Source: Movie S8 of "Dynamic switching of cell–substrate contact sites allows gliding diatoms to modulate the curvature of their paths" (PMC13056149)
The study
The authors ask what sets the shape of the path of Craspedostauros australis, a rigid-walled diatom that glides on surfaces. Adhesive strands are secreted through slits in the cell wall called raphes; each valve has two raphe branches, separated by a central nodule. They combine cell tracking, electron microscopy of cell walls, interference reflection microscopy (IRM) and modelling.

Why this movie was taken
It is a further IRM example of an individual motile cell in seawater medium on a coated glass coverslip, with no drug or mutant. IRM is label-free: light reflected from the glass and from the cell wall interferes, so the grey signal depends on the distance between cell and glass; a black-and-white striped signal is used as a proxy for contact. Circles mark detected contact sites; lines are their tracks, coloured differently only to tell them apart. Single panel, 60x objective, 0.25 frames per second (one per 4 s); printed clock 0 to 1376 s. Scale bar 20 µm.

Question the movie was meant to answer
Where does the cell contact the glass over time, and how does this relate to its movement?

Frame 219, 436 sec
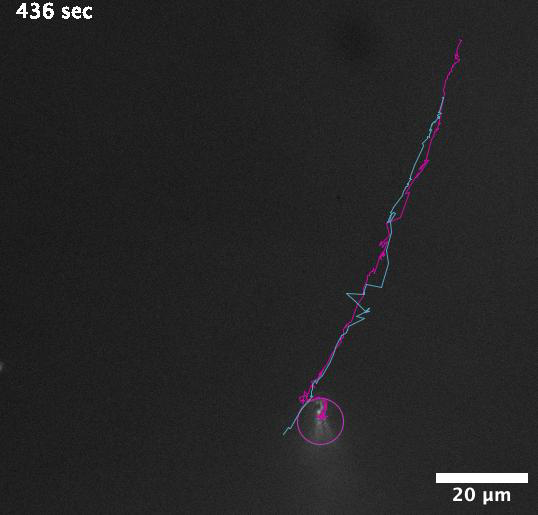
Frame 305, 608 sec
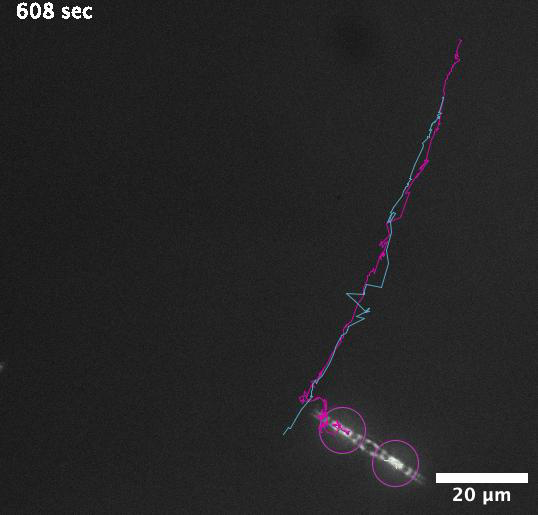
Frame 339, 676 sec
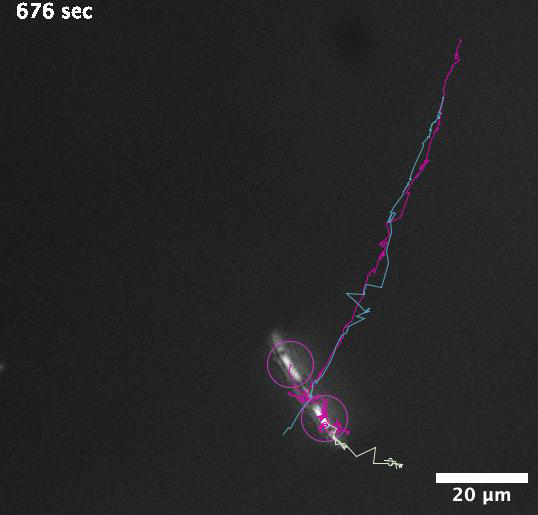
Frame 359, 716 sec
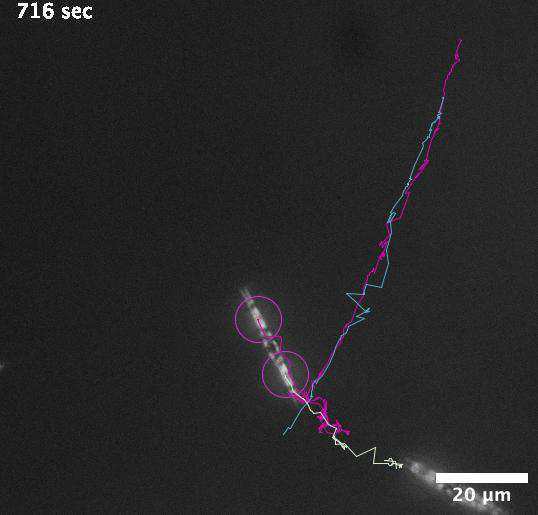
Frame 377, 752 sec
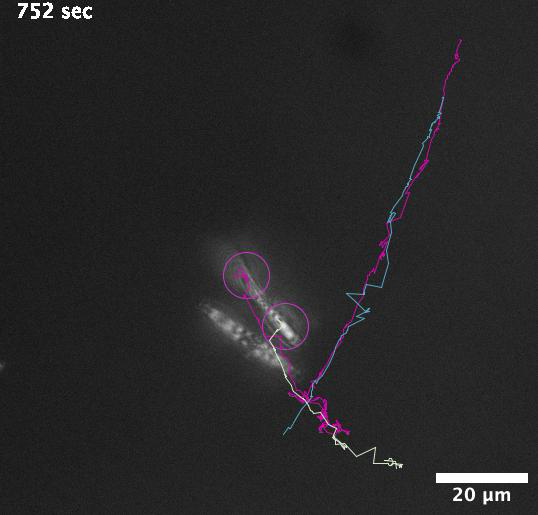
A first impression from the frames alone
Tethered turning comes in swings of similar angular speed, separated by long pauses. Seen: the raised half does not rotate evenly. It swings about 35° in 24 s, 50° in 32 s, about 50° in 32 s and 45-50° in 28 s, each near 1.5-1.7° per second. In between it can hold almost one heading for over 100 s (376-508 s). The rate is alike although the tethering end differs between the first two swings and the last two. Inference: a shared limit, such as motor speed acting at a fixed lever arm on the small foothold, could set it, with strand engagement acting as an on-off switch. Passive wobble would give variable speed and sign. The third turn continues more slowly (about 75° in 144 s), so slow turning exists too, and the swing windows were chosen by eye.

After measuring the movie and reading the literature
Tethered diatoms turn in bursts without shared speed
One diatom held to the glass by one end turned in fits and starts, but the common turning speed seen by eye disappears when heading is measured in every frame, and one cell in another movie spun in bursts more than ten times faster.

The first reader saw a diatom standing on one end, turning in swings of nearly equal speed with long pauses. I tracked the raised half every 4 s against the tracker's circle on the foothold. This is one cell and four swings.

The shared speed is not supported. The first swing gains about 24 deg in one 4 s interval, plain between frames 183 and 185. The second goes in steps of about 15 deg; the third lies between turns the other way. Over 28 s windows the rate runs continuously from -1.2 to 1.9 deg/s, and two states are preferred for few window offsets. The fastest windows of shuffled data are as fast (P=0.67) and about as alike (P=0.14), so choosing by eye is enough. Limits: headings carry 2-3 deg of noise, and the four fitted slopes (1.4-2.1 deg/s) are too uncertain to prove different.

The basic picture holds. There is no net turning from 376 to 508 s (0.02±0.03 deg/s), and the four swings turn the cell 43-49 deg.

A motor-speed limit looks unlikely on size: 1.5 deg/s on an assumed lever of a few µm is about 0.1 µm/s, against 0.63-0.78 µm/s in late gliding, but earlier gliding was only 0.23-0.31 µm/s.

In Movie S7 the raised cell stays sharp, and turning is strongly intermittent: about 850 deg, clockwise, 82% of it in steps above 4 deg/s. Of 8 bursts, 4 exceed 100 deg in 5.8 s, with peaks of 26-44 deg/s; the other 4 turn 18-91 deg. All 8 rotate about a point 8.4-9.4 µm from the cell middle, but on the glass this point wanders up to about 4.3 µm, so it is not one fixed spot. Two speed states were not supported there either. More than two turns one way exclude steady flow. In S6 turning is more gradual. So bursts of this kind appear in 1 of 2 other cells.

The best account is irregular pivoting on one foothold. Strands that hold and release could set the timing, but that is inferred: strands, force, flow and inhibitors are untested. The paper reports one-contact noise, jerks and stalls and names strand snapping or tug-of-war; its Fig. 4 and SI Figs S7-S9 plot curvature, not angular speed against time. Pivot and Stop are defined states in other diatoms (PMC11962607), and jerks from strand snapping are known along the raphe (cited in PMC11420354). This is a new case of a known kind; the shared speed is best explained by selection.

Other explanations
1. Motor-speed limit at a fixed lever arm (first reader). For: four similar means. Against: speed varies within swings; S7 peaks are more than ten times faster (different cell); with an assumed lever of a few µm, 1.5 deg/s is about 0.1 µm/s, against 0.63-0.78 µm/s when this cell glides late, though earlier gliding was only 0.23-0.31 µm/s, which weakens this argument. About 10%.
2. Passive wobble or flow. For: sign changes in S8; the paper names drag or strand severing for one-contact noise. Against: net turning in the S8 swings is one-handed; S7 makes more than two turns one way, which steady flow cannot do. Flow was not measured. About 15% as sole cause.
3. Steady gliding on a curved raphe segment (the paper's model: constant V and Omega, a circle). For: S6, the slow 1084-1192 s turn, and the wander of the S7 centre by up to 4.3 µm. Against: bursts and dwells. About 15% for the swings.
4. Collision: a neighbour passes at about 744-772 s and corrupts headings; it may affect the third lift but had left before 828 s. About 5%, one of four swings.
5. Optical: haze changes shape as the raised half changes height. The in-focus foothold turns too, so this adds noise only.

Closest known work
PMC11962607 (opened), the nearest: five benthic diatoms; defines Pivot (partly adhered cell rotates about its trailing end) and Stop, measures rotational speed, models Pivot as mean rate plus noise. Same: one-end pivoting interrupted by stops. Left as new: IRM-visible foothold in C. australis and, in one cell, repeated bursts about one point on the cell.
PMC11420354 (opened): C. australis myosins; summarises Gutierrez-Medina and colleagues on smooth versus jerky bead motion from elastic snapping of strands. Same: intermittent motion and likely mechanism. Differs: motion along the raphe, not rotation. The original was not found.
PMC13056149 (source, opened): see above.
PMC10547550 (not opened, seen): force and mechanosensing in a non-photosynthetic diatom.

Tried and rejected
Circle detection with a wrong threshold failed, rebuilt. Axis fit inside the circle was unreliable because the overlay hides pixels. False second circles were handled by nearest-anchor linking and a smoothed anchor. Headings at 752-772 s discarded (passing cell). S7 log speed: one Gaussian fits better than two (BIC 270 against 274). Claim that S7 bursts share one spot on the glass within 2 µm: came from 5 of 8 bursts and was dropped after all 8 gave up to about 4.3 µm. S7 frames 9-17 merge with a neighbour, excluded. S7's legend says 0.25 fps but its clock runs about 1.46 s per frame; at 4 s per frame the peak would be about 16 deg/s and bursts longer. S1-S5 and S9 were not examined: low magnification, no contact signal.

